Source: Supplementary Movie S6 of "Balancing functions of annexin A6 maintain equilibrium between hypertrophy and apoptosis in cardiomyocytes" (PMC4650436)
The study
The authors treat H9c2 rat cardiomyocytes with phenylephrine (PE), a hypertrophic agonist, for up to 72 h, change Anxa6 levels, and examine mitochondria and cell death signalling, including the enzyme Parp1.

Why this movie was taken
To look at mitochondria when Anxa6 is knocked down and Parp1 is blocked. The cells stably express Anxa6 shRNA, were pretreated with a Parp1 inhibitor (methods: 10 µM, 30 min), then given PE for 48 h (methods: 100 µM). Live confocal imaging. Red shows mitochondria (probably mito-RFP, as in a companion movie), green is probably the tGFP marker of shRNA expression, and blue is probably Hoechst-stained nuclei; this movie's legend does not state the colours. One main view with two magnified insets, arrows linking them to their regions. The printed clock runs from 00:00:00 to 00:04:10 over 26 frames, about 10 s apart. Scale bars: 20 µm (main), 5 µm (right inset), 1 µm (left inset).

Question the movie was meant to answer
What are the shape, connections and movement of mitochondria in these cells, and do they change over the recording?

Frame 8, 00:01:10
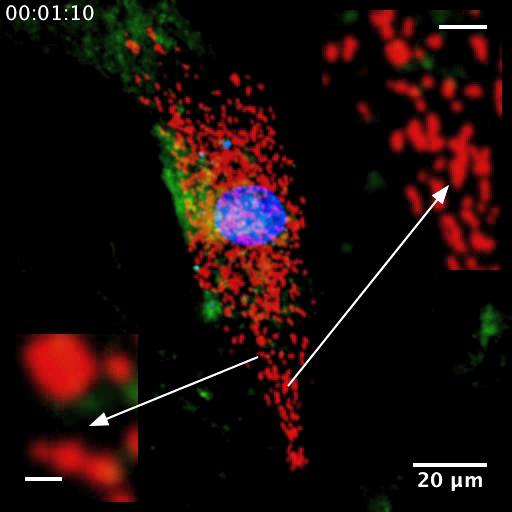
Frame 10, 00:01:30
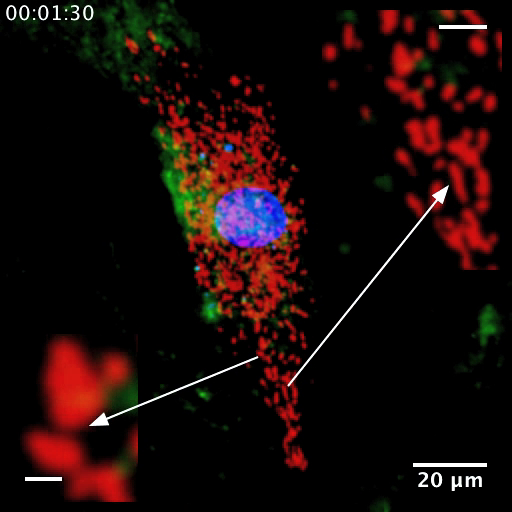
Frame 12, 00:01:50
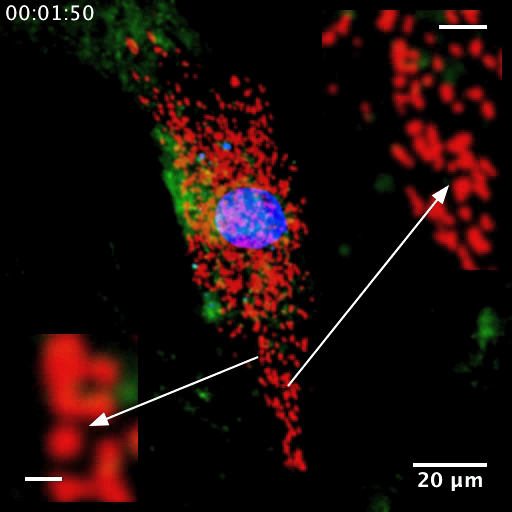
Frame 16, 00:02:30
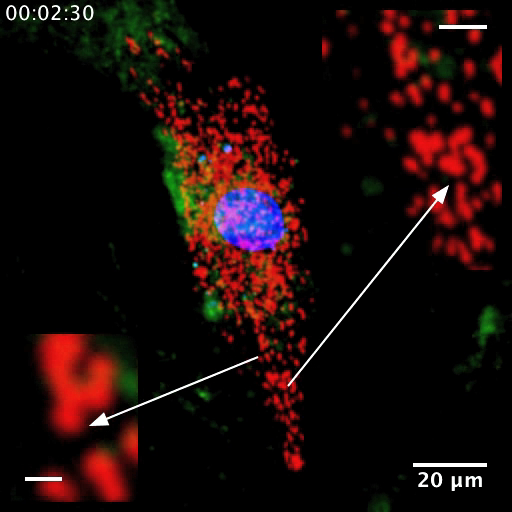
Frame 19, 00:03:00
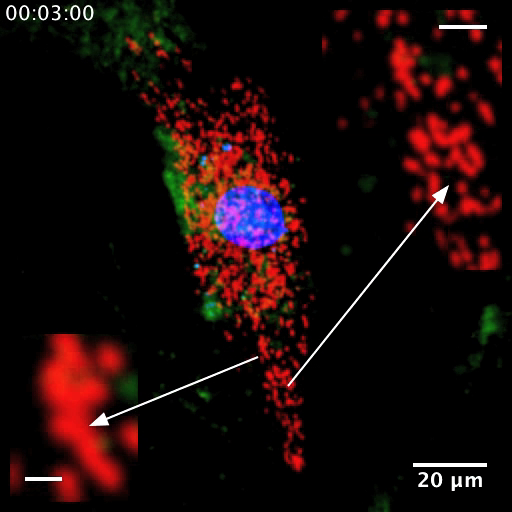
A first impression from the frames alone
A small mitochondrion stays beside a nearly stationary tGFP-channel body for over 3 min while the larger mitochondrion comes and goes. Seen: a rounded body in the probable tGFP channel, about 1 µm across, holds almost the same place throughout. From about 00:01:00 a small mitochondrial dot stays roughly 1-1.5 µm from its centre (by the inset bar), while the large mitochondrion beside it rounds, forks and extends. The curved arm (00:02:20-00:02:40) forms and breaks next to this body, and the dot is left beside it again. The notes read the dot's returns as tethering to the large mitochondrion; the dot may instead be anchored to this body while the large mitochondrion does the moving. Known: mitochondria make contacts with lysosomes and ER that can mark fission sites, and Anxa6 associates with late endosomes. Inference: the body could be a lysosome, late endosome or autofluorescent granule acting as an anchor or contact site. Crowding in a narrow process could also keep the two together.

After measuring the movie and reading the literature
Small mitochondrion stays beside a green granule
In one stressed rat heart-derived cell, one small mitochondrion stayed about 1.4 micrometres from a nearly stationary green granule for three minutes, steadier than most neighbouring pairs, but the granule is unidentified and the data cannot separate attachment from shared local movement or a lucky pick.

What cannot be tested comes first. The green body has no organelle marker, there is no depth, and nothing was perturbed, so contact and anchoring are untested. The whole case is one mitochondrion beside one body in one cell.

The pair itself is real. The left inset cuts the body at its edge and its 1 µm bar disagrees with the main bar by about 1.45-fold, so I measured in the right inset. The body is about 1 µm wide and wanders by 0.11 by 0.21 µm in frames 7-26. The dot is resolvable in 17 of those 20 frames at 1.41 ± 0.16 µm; an automatic track gives 1.38 ± 0.12 µm over 16 frames, steady in both halves. In three frames it is fused in the image with the large mitochondrion, so continuity is assumed there. The large mitochondrion joins it in tracked frames 9-19 and is 0.9-1.6 µm away in frames 20-26.

The reader said anchoring would fail if the distance varied as much as in neighbouring pairs. It varies less than in all 35 dot-dot pairs, and when each of 24 mitochondria may choose its steadiest neighbour, none does as well. That favours some coupling.

Other measurements go against anchoring. Body and mitochondria share motion, and after the median is removed three other neighbours up to 3.2 µm away still follow the body, including part of the large mitochondrion; one at 2.58 µm does not. One of 23 mitochondria has a more strongly co-moving neighbour. Relative to independent movement, 2 of 35 pairs are at least as coupled, and in the late half 1 of 19 pairs is as steady. The dot is not itself unusually still, and a second one below the body is stiller. Some dot within 1.9 µm is expected in 95% of frames at random places. No other green body repeats the behaviour. The tests against chance followed a choice made by eye, in a compressed display at 10-s intervals.

I favour shared local motion with crowding, as inference; contact or a third structure remains possible. Green spots outside the cell leave the body's nature open, and 0 of 3 other movies opened can test it.

The paper does not mention the granule in passages read, and Figures 5-8 and S1 do not show it. Prolonged mitochondria-lysosome contact is published in cardiomyocytes and neurons; only the setting would be new. LysoTracker or LAMP1 labelling with z-stacks would settle it.

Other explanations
1. Direct contact or anchoring of the dot to the body, about 20%. For: steadiest pair; step correlation 0.74 in x and y, permutation p = 0.0008 for y, on the hand-picked series and before removing common motion. Against: centres 1.4 µm apart with the body's half-height radius about 0.5 µm, so contact is unresolved; other neighbours co-move; co-movement is not unique (1 of 23 higher). 2.6% of random places look as steady.

2. Both held by an unlabelled third structure (ER, cytoskeleton), or the dot still bridged to the large mitochondrion, about 15%. For: several neighbours co-move; the dot joins the large mitochondrion at threshold in frames 9-19. Against: neither structure is labelled; the dot is separated by about 0.9-1.6 µm in frames 20-26.

Identity of the body, a separate question: tGFP aggregate, autofluorescent or endolysosomal granule, or patchy tGFP cytoplasm. Green spots also lie outside the cell, so debris in another plane is possible; co-motion with nearby mitochondria argues for a place inside (inference).

Artefacts: whole-field drift is too small (debris step SD 0.02 µm) although its sign correlates with body steps (0.42 x, 0.56 y), and so does nuclear motion in x (0.64), which adds to the shared-motion account. Local focus change and identity through merged frames are not excluded.

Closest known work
Nearest: PMC7532681 (opened at passages). Live confocal imaging of cardiomyocytes: mitochondria stay in prolonged contact with enlarged lysosomes under 9-h hypoxia (264.3 vs 38.7), loosened by TBC1D15. Same: heart-cell mitochondria beside a round body for minutes. Differs: lysosomes labelled, contacts scored, hypoxia instead of Anxa6 knockdown with Parp1 block. What would be left as new is only the setting, and only if the body proved to be a lysosome.

PMC7985376 (opened at passages): labelled mitochondria-lysosome contacts in human neurons last 88 s on average, longer in axons; contacts in axons and dendrites show reduced motility of both. Same: stable pair in a narrow process. Differs: neurons, labelled, 2-s interval.

PMC3544845 (opened at passages): mitochondria fragment without AnxA6, which binds Drp1. No granule anchoring in passages read.

PMC10810863 (opened at passages): open H9c2 videos of mitochondria with endosomes or lysosomes, in which this could be tested.

PMC8429648 (not opened; abstract only): lysosomes recruited to mitochondrial division sites. I did not test for fission at the body.

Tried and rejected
First green/red leakage value (0.9) was contaminated by the white arrow and bar; redone at 0.08. Left-inset distances dropped: body clipped, bar about 1.45x off. 'A dot is always within 1.9 µm' dropped as evidence: 62% of random places meet it. The hand-picked series was replaced by the automatic track for ranks. 'Highest co-movement' holds only among tracks compared with the body; 1 of 23 pseudo-anchors exceeds it. Whole-field drift too small. Other green bodies as repeats failed: (424,85) 0.65 ± 0.36, (414,89) 1.56 ± 0.18, (443,74) 1.42 ± 0.72 µm. Checks failed on script errors; a check stopped part-way.

